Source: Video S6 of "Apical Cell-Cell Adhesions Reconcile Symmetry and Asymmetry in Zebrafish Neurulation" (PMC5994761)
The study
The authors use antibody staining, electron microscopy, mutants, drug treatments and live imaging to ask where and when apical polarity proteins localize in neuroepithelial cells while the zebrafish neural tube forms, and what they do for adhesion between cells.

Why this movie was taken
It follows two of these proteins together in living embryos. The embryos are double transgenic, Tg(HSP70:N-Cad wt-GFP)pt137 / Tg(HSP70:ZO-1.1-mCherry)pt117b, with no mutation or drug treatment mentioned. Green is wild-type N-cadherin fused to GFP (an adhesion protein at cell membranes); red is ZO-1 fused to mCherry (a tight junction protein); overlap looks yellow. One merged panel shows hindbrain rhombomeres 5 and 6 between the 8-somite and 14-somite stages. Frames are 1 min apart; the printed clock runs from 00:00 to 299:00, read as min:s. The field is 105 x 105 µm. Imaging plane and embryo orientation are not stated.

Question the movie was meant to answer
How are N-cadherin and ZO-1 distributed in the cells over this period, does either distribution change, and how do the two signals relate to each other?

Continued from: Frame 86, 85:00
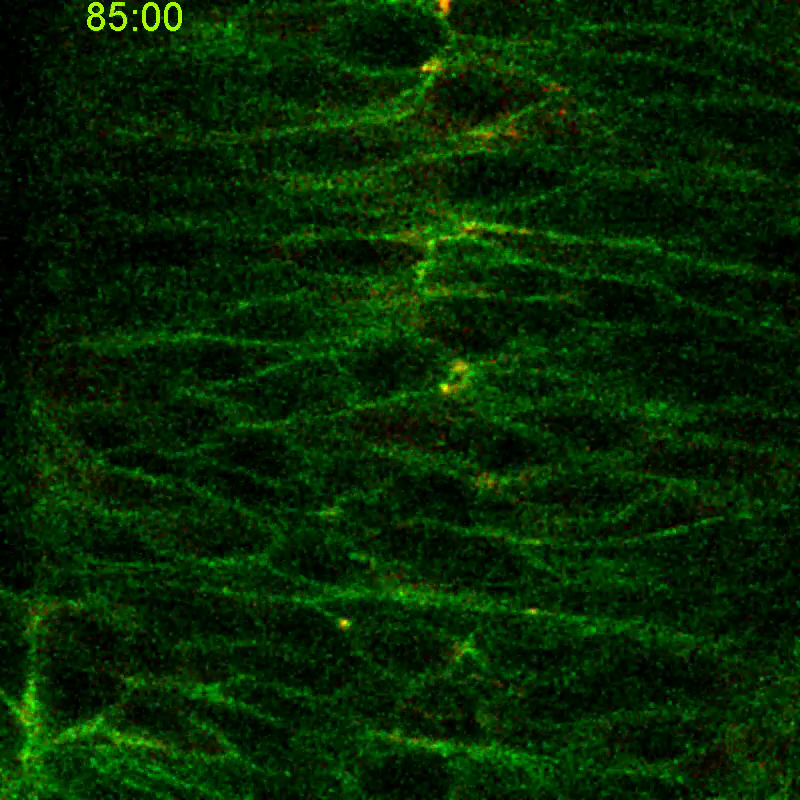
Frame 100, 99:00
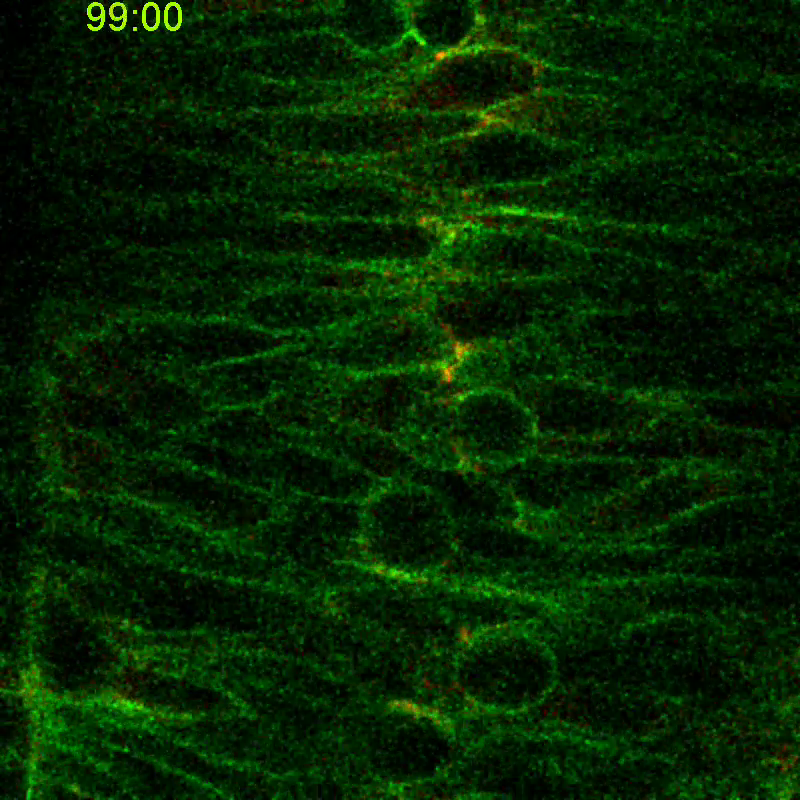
The neuroepithelial cells are dividing at the presumed midline, and existing junctions there become part of the new cell boundaries. At the upper edge, a round cell stretches to about 15 µm by 97:00 and becomes two rounded profiles side by side along the presumed mediolateral axis by 99:00. A bright, forked N-cadherin contact separates them, with little ZO-1, the clearest evidence yet of cytokinesis. Three lower cells also round to 12–13 µm, probably entering mitosis. The uppermost widens to about 16 µm at 98:00, and by 99:00 a sharp profile about 10–11 µm across and a fainter one, very probably its sister, lie on either side of the midline.

Below the lowest aligned segment, the weak ZO-1 patch condenses with N-cadherin by 90:00 and sits at the waist of that uppermost cell at 96:00–98:00. By 99:00 it has spread as spots along the face between the two sisters, so this cleft forms at an existing junction, unlike the ZO-1-poor contact at the upper edge. The branched focus farther down compacts and remains beside another rounded cell. Off-line clusters differ in fate: the lower spot becomes diffuse by 97:00, whereas the upper cell's tapered end regains a double-labelled spot at 88:00–92:00.

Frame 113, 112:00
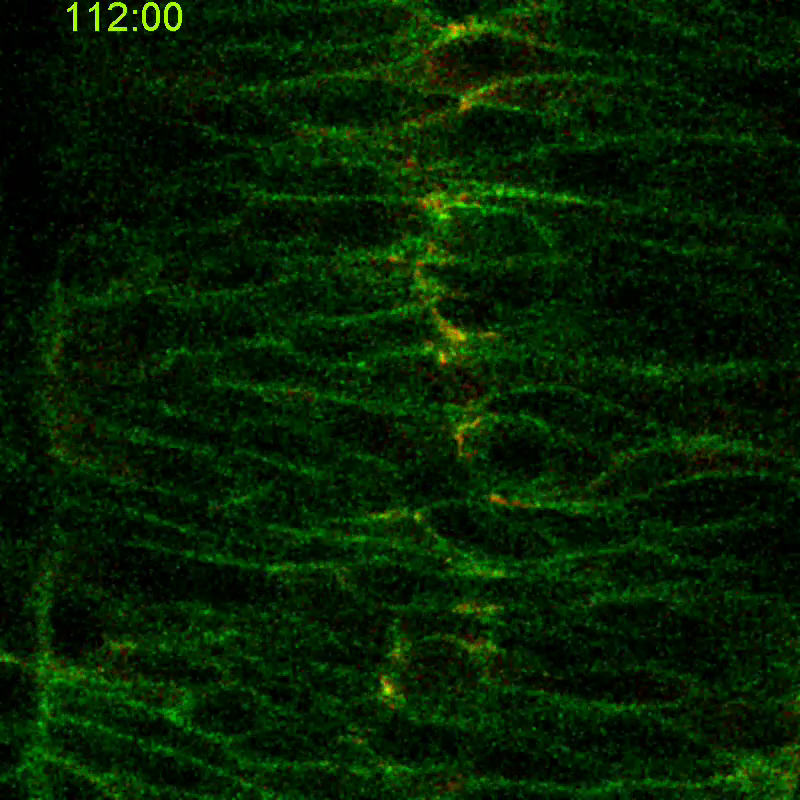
The neuroepithelial cells are now joining their apical contacts into a longer midline, and a midline-crossing division adds a new piece to it. The upper and lowest aligned sites become linked by a beaded N-cadherin and ZO-1 line about 20 µm long, nearly continuous from 108:00.

Below them, the sister pair seen at 99:00 separates across the midline. By 102:00–103:00 the spots on the face between them have joined into a double-labelled contact about 8 µm long, lying along the midline. One sister stays round until 103:00, then extends away, while the contact stays put as a short curved segment, so it probably anchors that end as the body lengthens. Mirror-image inheritance of an apical junction at the cleavage plane would produce exactly this.

Two other round cells very probably divide by 103:00: each is replaced by a smaller profile, about 9–10 µm across, displaced toward the opposite side. No furrow or clear sister is seen. One tapers outward, leaving N-cadherin with a little ZO-1 at its inner tip; the other loses its round outline beside double-labelled patches.

Another cell's tip near the midline condenses a ZO-1-rich spot by 106:00. Lower down, junctions remain separate, so assembly is uneven along the hindbrain.

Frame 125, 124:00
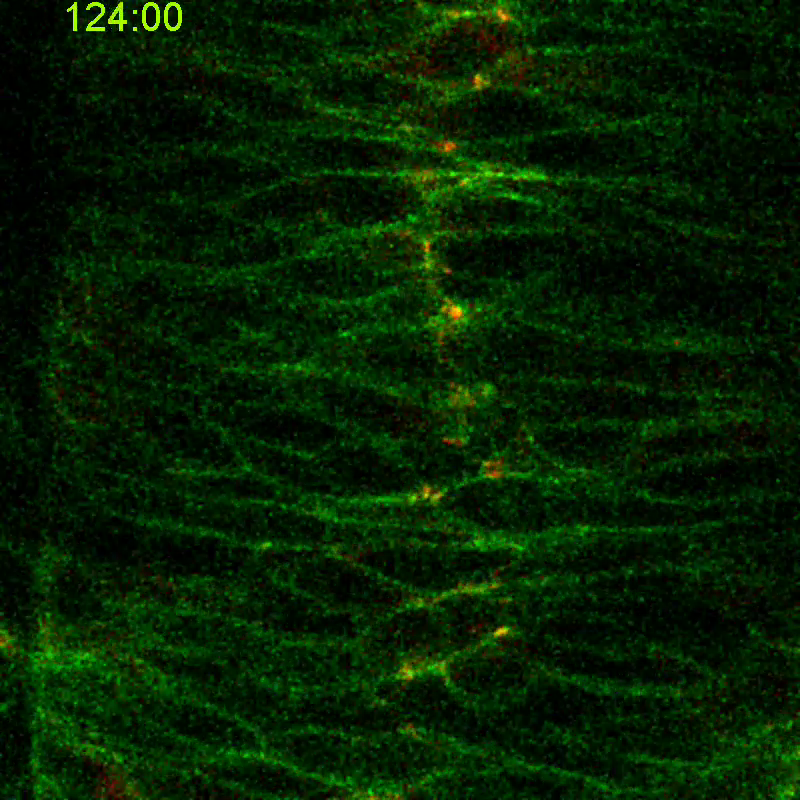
The neuroepithelial cells are consolidating apical junctions into compact foci more than lengthening the midline. The branched lower end of the linked line draws in, becoming by 120:00–124:00 a bright knot of N-cadherin and ZO-1, while the line above thins and its upper focus turns diffuse. Farther down, two streaks along cell edges shorten into spots near the cell tips, and a ZO-1-rich spot brightens above the line. Clusters on converging contacts probably merge or contract.

The curved segment left between the earlier sisters broadens from 118:00 into a loose N-cadherin patch with a separate ZO-1 streak, so a new sister contact still has to be remodelled before it is stable. The round cell beside it loses its outline; its division is unproven.

Lower, a round cell about 12 µm across divides very probably between 116:00 and 118:00. From 118:00 to 121:00 two profiles, about 8–9 µm across, lie on either side of an oblique double-labelled contact, which joins the two foci that had flanked the mother and is about 15 µm long by 120:00. No furrow is caught, but this arrangement fits sisters sharing a contact built between existing foci. Division may thus connect clusters, although this contact does not yet follow the midline.

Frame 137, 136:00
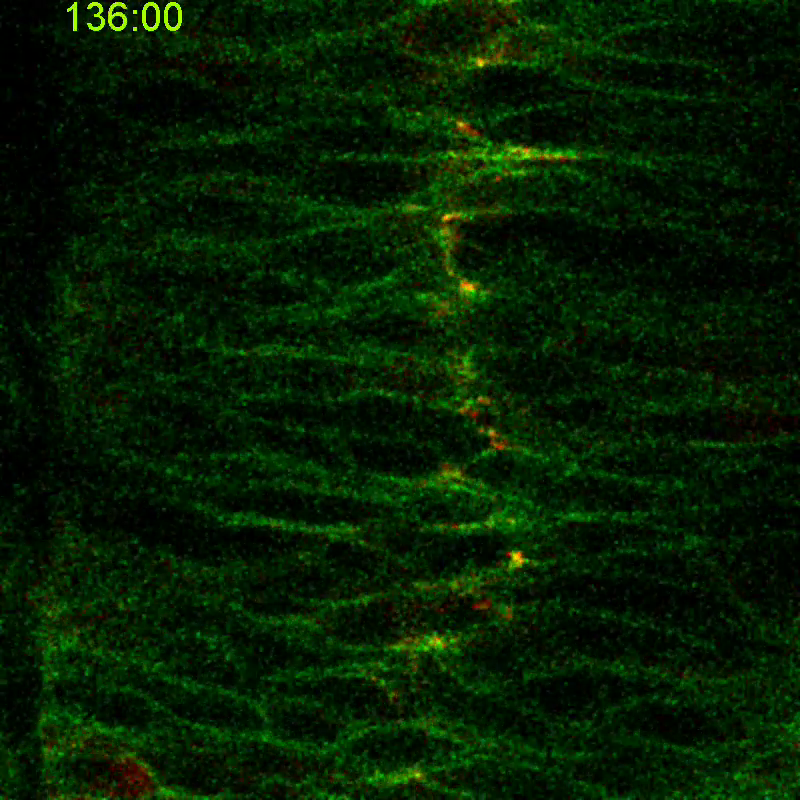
The neuroepithelial cells are closing one gap in the apical midline while other contacts come apart. Below the bright knot, the loose N-cadherin patch, the ZO-1 streak and the neighbouring focus stay separate until about 130:00. ZO-1 beads then bridge the last two, and by 136:00 all three form an oblique, uneven chain about 12 µm long. Above it, the line between the knot and the upper focus persists and that focus regains ZO-1, so the thinning noted at 124:00 was temporary. Most of these sites also shift together by about 3 µm, which is tissue movement or drift rather than junction sliding.

Lower down, a double-labelled spot appears at the end of a streaky contact at 128:00 and becomes compact by 132:00–134:00, consistent with local clustering. The oblique contact between presumed sisters loses its continuity, and its outer focus becomes diffuse, so that link was transient.

Near the upper end, ZO-1 also builds up along a lateral N-cadherin contact outside the midline from 128:00, so its recruitment is not yet strictly apical.

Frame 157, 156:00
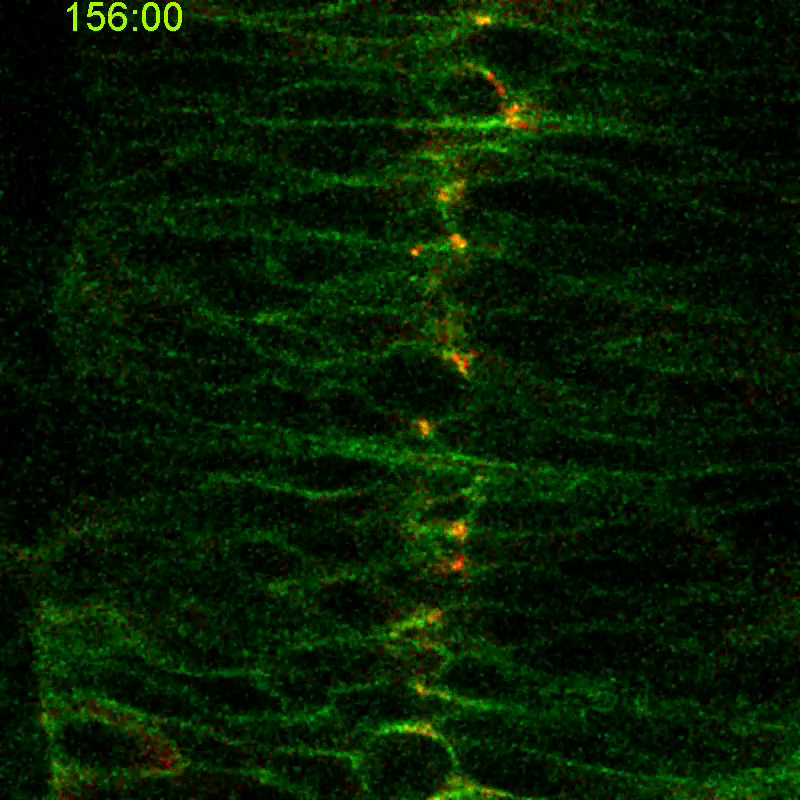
The neuroepithelial cells are drawing their scattered junctions into a straighter midline, but it is still a row of separate foci. In the lower half, the sideways spread of the main foci narrows from about 13 to 5 µm, mostly because one double-labelled spot moves about 7 µm inward while upper sites barely shift sideways. The oblique chain condenses, so clusters are probably contracting as well as aligning.

At the upper end, a cell rounds to about 11 µm by 146:00, with double-labelled foci already beside it, and very probably divides by 152:00–153:00, when two profiles lie side by side. By 153:00 a curved, ZO-1-rich contact runs between them, joining those foci, unlike the N-cadherin-rich contact seen at the upper edge at 99:00; inherited junctions and new recruitment are both possible. An oval neighbour above also borders this contact. ZO-1 also fades from the lateral contact below, where N-cadherin persists.

A lower cell rounds by 146:00 and loses its outline by 156:00, with no division seen. Its midline-facing N-cadherin and ZO-1 persist, so rounding does not dismantle this junction.

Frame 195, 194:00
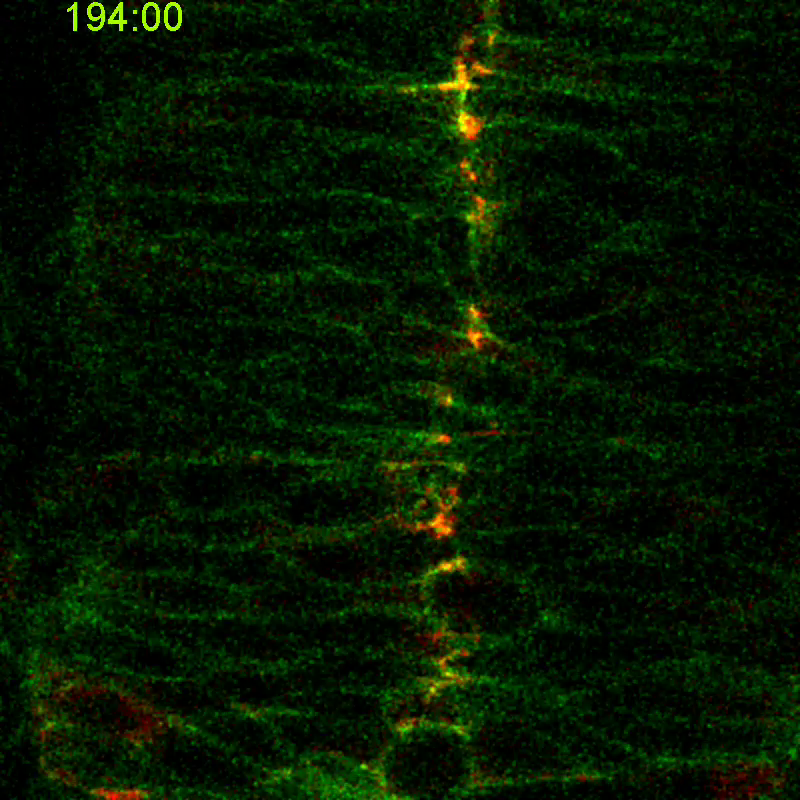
The neuroepithelial cells are now concentrating ZO-1, together with N-cadherin, into a recognizable apical midline. The foci in the upper third become a nearly straight, beaded line about 30 µm long by 194:00. ZO-1 along it brightens by about 60%, whereas N-cadherin there rises only by about a tenth while fading by about a fifth to either side. ZO-1 is therefore probably being recruited or clustered, and N-cadherin selectively kept; fading expression or bleaching alone would not brighten the midline.

Divisions bend the line and then build into it. The oval cell bordering the ZO-1-rich contact rounds to 14 µm by 162:00 and is replaced by 170:00 with two profiles side by side; the straight double-labelled contact between them becomes part of the upper line. A cell about 11 µm across at 162:00 is replaced by 169:00 with two round profiles straddling the midline, very probably sisters, and the focus beside them persists. Between these, the line bows around a rounded cell at 175:00–181:00, then by 183:00 runs straight between two new profiles, probably another pair.

Assembly remains uneven: lower junctions are still separate arches and knots, and near the upper end both proteins also extend about 10 µm along a lateral contact.

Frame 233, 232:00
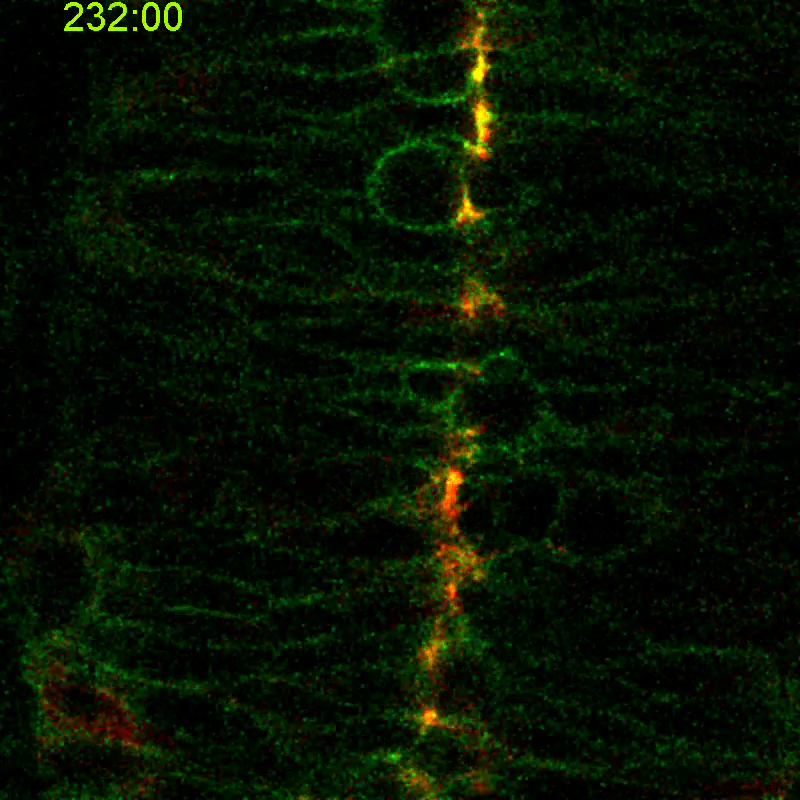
The neuroepithelial cells are extending an organized apical midline into the lower half of the hindbrain, and many of their divisions no longer cross it. The arches and knots still separate at 194:00 become a nearly continuous N-cadherin and ZO-1 line about 38 µm long. A loose ring beside the midline draws in by about 213:00 to a compact, ZO-1-rich segment along it, so junctions probably contract into line. The upper line thickens and loses its lateral extension. Gaps remain between the two stretches.

A lower cell stretches at 203:00, and by 204:00 two round profiles flank the midline. Their shared contact carries N-cadherin, with ZO-1 strongest at its ends. Three other divisions leave both daughters on one side. Beside the upper line, a 13 µm cell furrows at 218:00; the inner daughter keeps the double-labelled midline edge while the other lies farther out. At 226:00 a cell just above, and a round cell beside the lower line, each become an inner and an outer profile. Exchange across the midline is reported to end once the tissue becomes epithelial (PMC3623869), and the line may already be such a barrier.

The upper line bows away from these cells but stays intact and straightens by 232:00. The remaining round cell, about 12–13 µm across, has N-cadherin all around, but ZO-1 is over ten times brighter at its midline edge than elsewhere, so apical ZO-1 restriction probably survives mitotic rounding.

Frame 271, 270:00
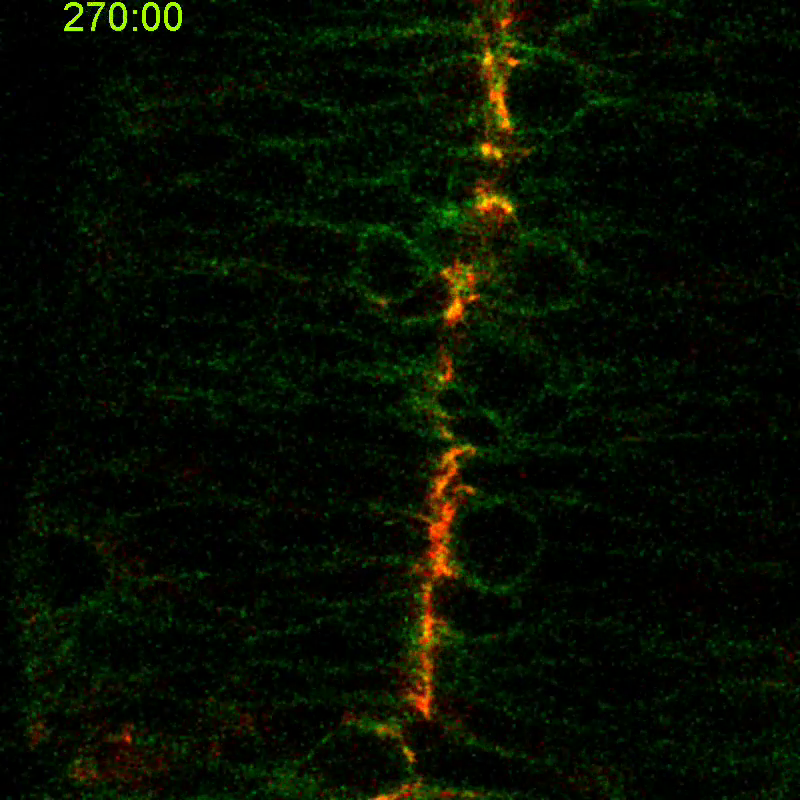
The neuroepithelial cells are joining the upper and lower apical stretches and compacting the lower one. By 251:00 N-cadherin and ZO-1 foci form a patchy bridge across the gap. By 270:00 the lower line runs without obvious breaks for about 35 µm, although below it the junctions still split around a rounded cell. ZO-1 along this stretch rises by about a third while N-cadherin hardly changes and its lateral signal keeps falling. ZO-1 is therefore still being added or retained there; GFP bleaching could lower N-cadherin but would not raise ZO-1.

The upper 13 µm round cell very probably divides by 238:00, when smaller profiles flank a persistent double-labelled focus. That focus loosens around 245:00, then recompacts into a small arch by 257:00, so junctions remodel locally after division.

Lower down, the outer profile left by the division at 226:00 stays round, about 11–12 µm across, and moves from about 19 to 8 µm from the line, mostly by 257:00, then stays against it. It remains round for some 40 min without dividing, so it is more probably a daughter returning toward the apical side than a cell approaching to divide. N-cadherin surrounds it, but ZO-1 remains at the midline.

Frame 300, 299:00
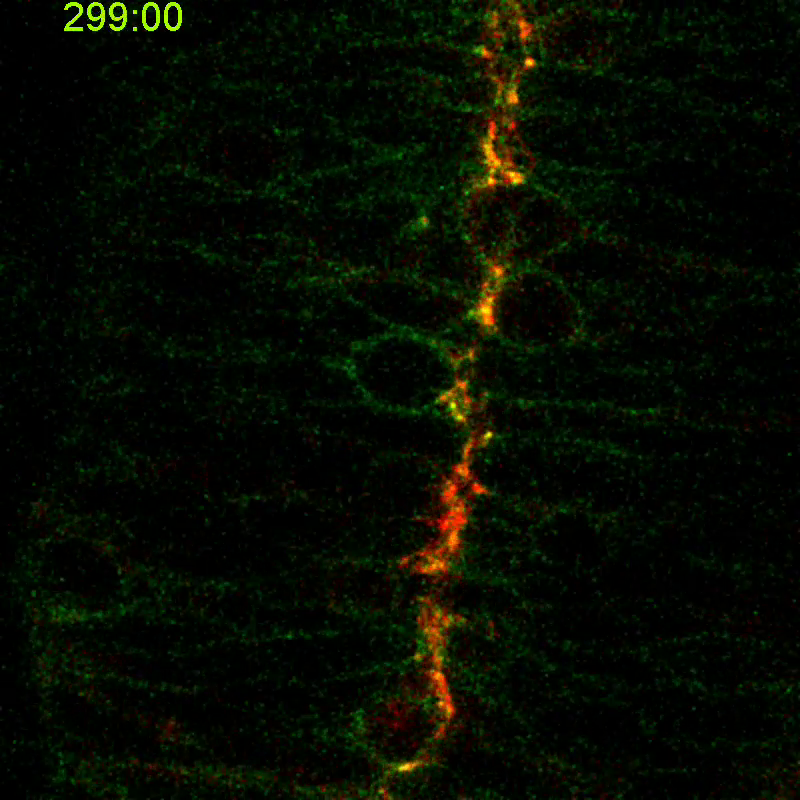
The neuroepithelial cells now keep a shared apical midline through most of the field while still dividing and remodelling against it. A cell about 11–12 µm across rounds beside the bridge by 275:00 and bows it away. At 280:00 an N-cadherin-rich furrow cuts in from its outer side, and two smaller profiles then lie one after the other along the midline, both on the same side. Unlike the earlier same-side divisions, this one separates daughters along the line, the orientation reported for the zebrafish neural division that follows the midline-crossing one (PMC3623869). The bridge fills in and straightens afterwards.

Continuity is still incomplete: a gap of about 10 µm remains where a rounded cell straddles the midline, and the lower line opens a 3 µm break by 284:00. Below that, the line joins the bottom arch by 299:00.

At the upper end, double-labelled junctions separate into two strands up to 5 µm apart, perhaps the rims of facing apical surfaces before lumen opening, though no lumen is evident. A newly rounded cell keeps N-cadherin all around but ZO-1 mainly at its midline end. N-cadherin has thus gone from whole-cell outlines, and ZO-1 from scattered puncta, to shared apical junctions, with ZO-1 more tightly restricted.

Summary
Neuroepithelial cells in the hindbrain build a shared apical surface where the two sides of the neural rod meet. N-cadherin holds neighbours together, and ZO-1 is known to couple junctional proteins to actin. At 00:00 N-cadherin outlines elongated cells along their length, while ZO-1 forms sparse, unaligned puncta, somewhat more often near the centre. Between about 26:00 and 40:00, double-labelled clusters appear near cell tips and some roughly line up. Until about 136:00 these sites grow, link, split and sometimes disperse or re-form, so assembly is piecemeal and reversible. From 136:00 to 156:00 the foci draw into a narrower row. A beaded line about 30 µm long forms in the upper third by 194:00, and a second, about 38 µm long, lower down by 232:00. A bridge follows from 251:00. Divisions feed into this: several sister pairs straddle the midline (99:00, 169:00–170:00, 204:00), and their contacts often gain both proteins. Later divisions often leave both daughters on one side (218:00, 226:00, 280:00). At 299:00 the midline spans most of the field with gaps, and no lumen is evident. The tissue also slides about 45 µm along the midline through the field, mostly before 160:00, so the cells in view change.

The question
Both distributions change. N-cadherin goes from broad cell outlines to midline enrichment with weak lateral signal; ZO-1 goes from scattered puncta to the same midline. In a fixed central band, N-cadherin rises from about 1.0 to 3.6 times the flanks, and ZO-1 from about 1.5 to 13 times. They get there differently. Midline N-cadherin stays roughly constant while lateral N-cadherin fades about fivefold. ZO-1 at the midline brightens about fivefold while its total over the field hardly changes, which suggests redistribution. They overlap extensively but not completely: N-cadherin surrounds rounded cells, whereas ZO-1 is mostly restricted to their midline edge, and their ratio varies along the line. ZO-1 is biased to the centre earlier, though diffuse ZO-1 in a few bright central cells contributes; individual junctions show no fixed order. One merged view cannot resolve whether they share a junction, and heat-shock expression, bleaching and focus limit intensity comparisons.

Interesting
1. Rounded cells keep N-cadherin all around but ZO-1 mainly at their midline edge; in one at 229:00 it is over ten times brighter there than elsewhere. Apical identity may therefore survive mitosis. I am fairly confident. Chromosome and membrane markers, 3D imaging and endogenously tagged ZO-1 would test it.

2. Junctions lie at some cleavage planes. A double-labelled spot at a cell's waist at 96:00–98:00 becomes the sister contact by 102:00, and ZO-1 gathers between sisters at 75:00 and 153:00, though little does at the upper-edge contact at 99:00. Pard3 is known to gather at the cleavage furrow in this tissue (PMC2791883), but midline polarity also forms when these divisions are blocked (PMC3623869). Division may thus help place junctions without being required. Blocking division in these fish would test it.

3. Divisions shift from crossing the midline to staying on one side as the line becomes continuous. The line may act as a barrier, or division mode may follow the cells' own age, as transplants suggest (PMC3623869). The sample is small. Weakening N-cadherin at the line locally, then scoring division mode, would separate these.

